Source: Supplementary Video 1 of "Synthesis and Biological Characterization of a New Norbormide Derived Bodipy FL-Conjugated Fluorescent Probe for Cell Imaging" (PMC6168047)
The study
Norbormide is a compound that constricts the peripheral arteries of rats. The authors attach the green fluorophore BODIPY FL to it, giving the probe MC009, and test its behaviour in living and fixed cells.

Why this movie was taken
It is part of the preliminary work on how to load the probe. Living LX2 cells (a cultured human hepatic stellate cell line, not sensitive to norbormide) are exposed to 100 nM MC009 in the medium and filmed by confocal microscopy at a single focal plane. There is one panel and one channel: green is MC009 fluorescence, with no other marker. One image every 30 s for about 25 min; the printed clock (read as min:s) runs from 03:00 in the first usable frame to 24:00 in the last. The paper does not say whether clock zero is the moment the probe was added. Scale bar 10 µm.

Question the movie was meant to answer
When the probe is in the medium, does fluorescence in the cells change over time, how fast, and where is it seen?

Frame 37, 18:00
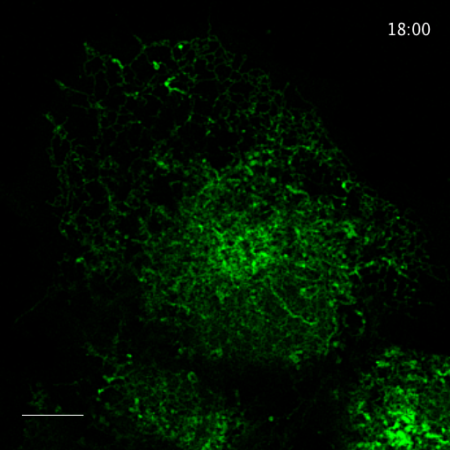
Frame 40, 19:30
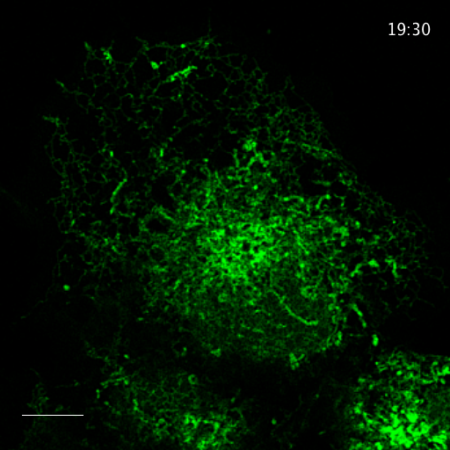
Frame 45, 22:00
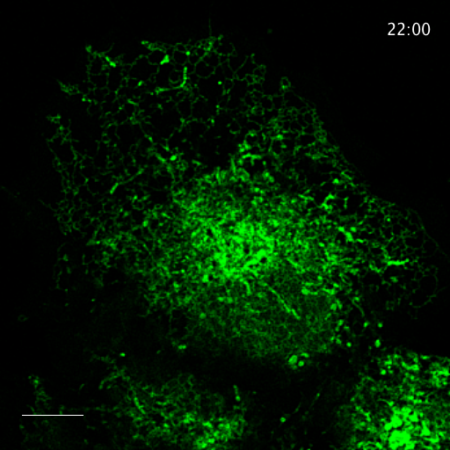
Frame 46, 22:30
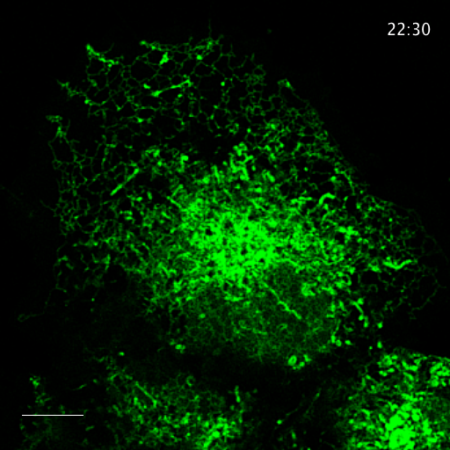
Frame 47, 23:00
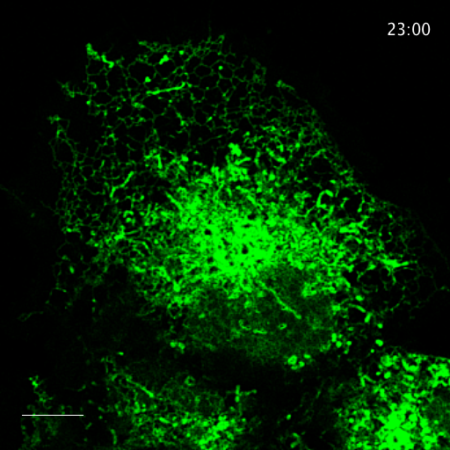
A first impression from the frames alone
Labelling speeds up late instead of levelling off, and the thick tubular bodies seem to gain more than the marginal ER. Frames: after a near plateau between about 06:30 and 12:30, MC009 signal climbs from 18:00. It rises steeply from 22:00 to 24:00 in the main cell and both neighbours, with no visible rise in the medium. In the last minute the thick threads and cluster brighten strongly, while the marginal polygons change little. Established: passive partitioning from a constant bath should slow with time. Inference: the probe may move into a second, slower compartment, such as mitochondria or mitochondria-ER contacts, after filling the ER. Alternatively, repeated illumination may increase permeability or binding. Better focus and the 22:30 step are strong rivals, and saturation hides the true ratio of thick bodies to ER.

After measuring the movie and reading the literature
Late brightening is real; organelle selectivity is not shown
All three cells in this one movie brighten faster in the last two minutes, but wherever the picture is not overexposed the fine ER and the thick bodies brighten by about the same factor, and shifts in focus and camera settings mean the cause of the speeding-up cannot be told.

MC009 is a lipophilic probe that stains ER and mitochondria in LX2 cells. The first reader saw a plateau, then a late surge, and thought thick bodies gained more than fine ER, suggesting a second compartment.

What cannot be tested comes first: the cause. There is one uptake movie, one 8-bit plane, no settings log and no unexposed field, and the perinuclear cluster is clipped.

The surge is seen in 3 of 3 cells, with flat medium. From frame 45 to 49 slopes are 14, 24 and 19 AU/min, four to seven times those at frames 37-45.

It is not smooth. Margin growth is linear from 28 to 45. The surge opens with a 1.2- to 1.5-fold jump at 45>46 in 5 of 5 regions (z 2.1-3.1), then steps shrink. The plateau is compromised too: frame 14 brightens about 1.6-fold in three areas along with medium noise, and at frame 27 medium noise collapses, margin signal drops to a third and structural correlation halves. These look like setting or focus changes (inference).

Marginal ER does not stay put: it doubles (x1.96 and x2.30). In the almost unclipped left margin thick/ER is 2.87 then 2.78, and an injected 1.2-fold thick-body gain would have given 3.53. One test went against this: with loose filtering, thick bodies gained more in 17 of 24 unclipped tiles, several of them cell-edge or nearly empty. Restricting to tiles inside the cell, a choice made afterwards, gave 6 of 11 with medians x1.59 and x1.58. A small difference remains possible; a strong one outside the clipped cluster does not.

During the surge the section across the main nucleus goes from reticulum to hollow, and part of it dims while cytoplasm brightens, fitting a shift of plane relative to the nucleus. Against a simple artefact, medium noise and structural correlation do not step at 45>46 and nucleus and margin gain unequally. Real extra uptake remains possible.

Neither other movie films loading. The paper's Figure 2D already plots slow-then-fast loading, unremarked, but steep at 16-20 min and flat at 22-24, unlike this movie. Related norbormide probes load within minutes in the passages read.

Conclusion: late brightening is real in these three cells and already plotted in kind; organelle-selective loading is not supported; the acceleration is most likely ongoing uptake distorted by imaging. Unsaturated autofocused stacks with a field imaged once at 24 min would decide.

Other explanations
A. Real late or stepwise uptake by the whole cell (slow mixing, delayed arrival, binding): about 25%. For: 3 of 3 cells and both structure classes rise with flat medium; Figure 2D is also slow-then-fast. Against: the Figure 2D surge is at 16-20 min and near flat at 22-24, exactly when this movie surges; the plateau contains steps. Needed test: settings log or repeat with autofocus; cannot be run.
B. Selective late entry into mitochondria or mitochondria-ER contacts: about 7%. For: MC009 labels COX-IV mitochondria; 17 of 24 loosely filtered tiles; the perinuclear cluster brightens strongly. Against: 6 of 11 in-cell tiles with equal medians, 11 of 30 for frames 36-37 to 44-45; left margin flat and the injection control would have shown a 1.2-fold gain; bright bodies already 3.0-3.9 times ER at frame 7. Needed: mitochondrial marker, FCCP, unclipped data; cannot be run.
C. Light-induced permeability or phototoxicity: about 3%. For: repeated scanning. Against: no ER collapse or obvious fragmentation seen. No unexposed field, so untested.

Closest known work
Nearest: PMC6168047 (source, opened): same probe, cell and dose; Figure 2D already shows slow-then-fast loading. What is left as new is only this movie's later timing (22-24 min), which is not trustworthy as biology, and an equal thick/ER gain, which is a negative result.
PMC5034647 (opened at passages): parent probe NRB-AF12 in LX2; uptake starts in seconds and completes in minutes; ER and mitochondria labelled; no late acceleration in passages read.
PMC6453474 (opened at passages): MC009 in Drosophila larvae; structures clear in under 2 min; muscle uptake filmed about 5 min (S3 Fig not seen); no late phase in passages read.
PMC7409196 (opened at passages): lipophilic rhodamine esters accumulate in mitochondria over hours; different dye and cell.
PMC11853634 (opened at passages): laser-induced mitochondrial shape change, only with red dyes; bears on the light rival, not on uptake.

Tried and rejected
Detector-gain step at 45>46: not supported, medium noise unchanged; the same measure did detect 13>14. Abrupt focal jump at 45>46: not seen; the same correlation did detect 26>27. One uniform multiplier for 45-49: rejected, nucleus x1.27 vs margins x1.8. Pure saturation: rejected, unclipped left margin doubles. Selective thick-body gain: loosely filtered tiles were for it (17 of 24), in-cell tiles were not (6 of 11); the filter was set after the first result, tiles overlap slightly, and 11 is few, so a small difference (about 10%) cannot be excluded. Right-margin and mid-cell ratios (2.21 to 1.24; 2.20 to 1.31) discarded late because 3-4% of pixels are clipped. Video 2 as uptake control: unusable; already loaded, and intensity scale jumps (28>29: medium 0.021 to 0, ER 105 to 84, top 3% 213 to 217).

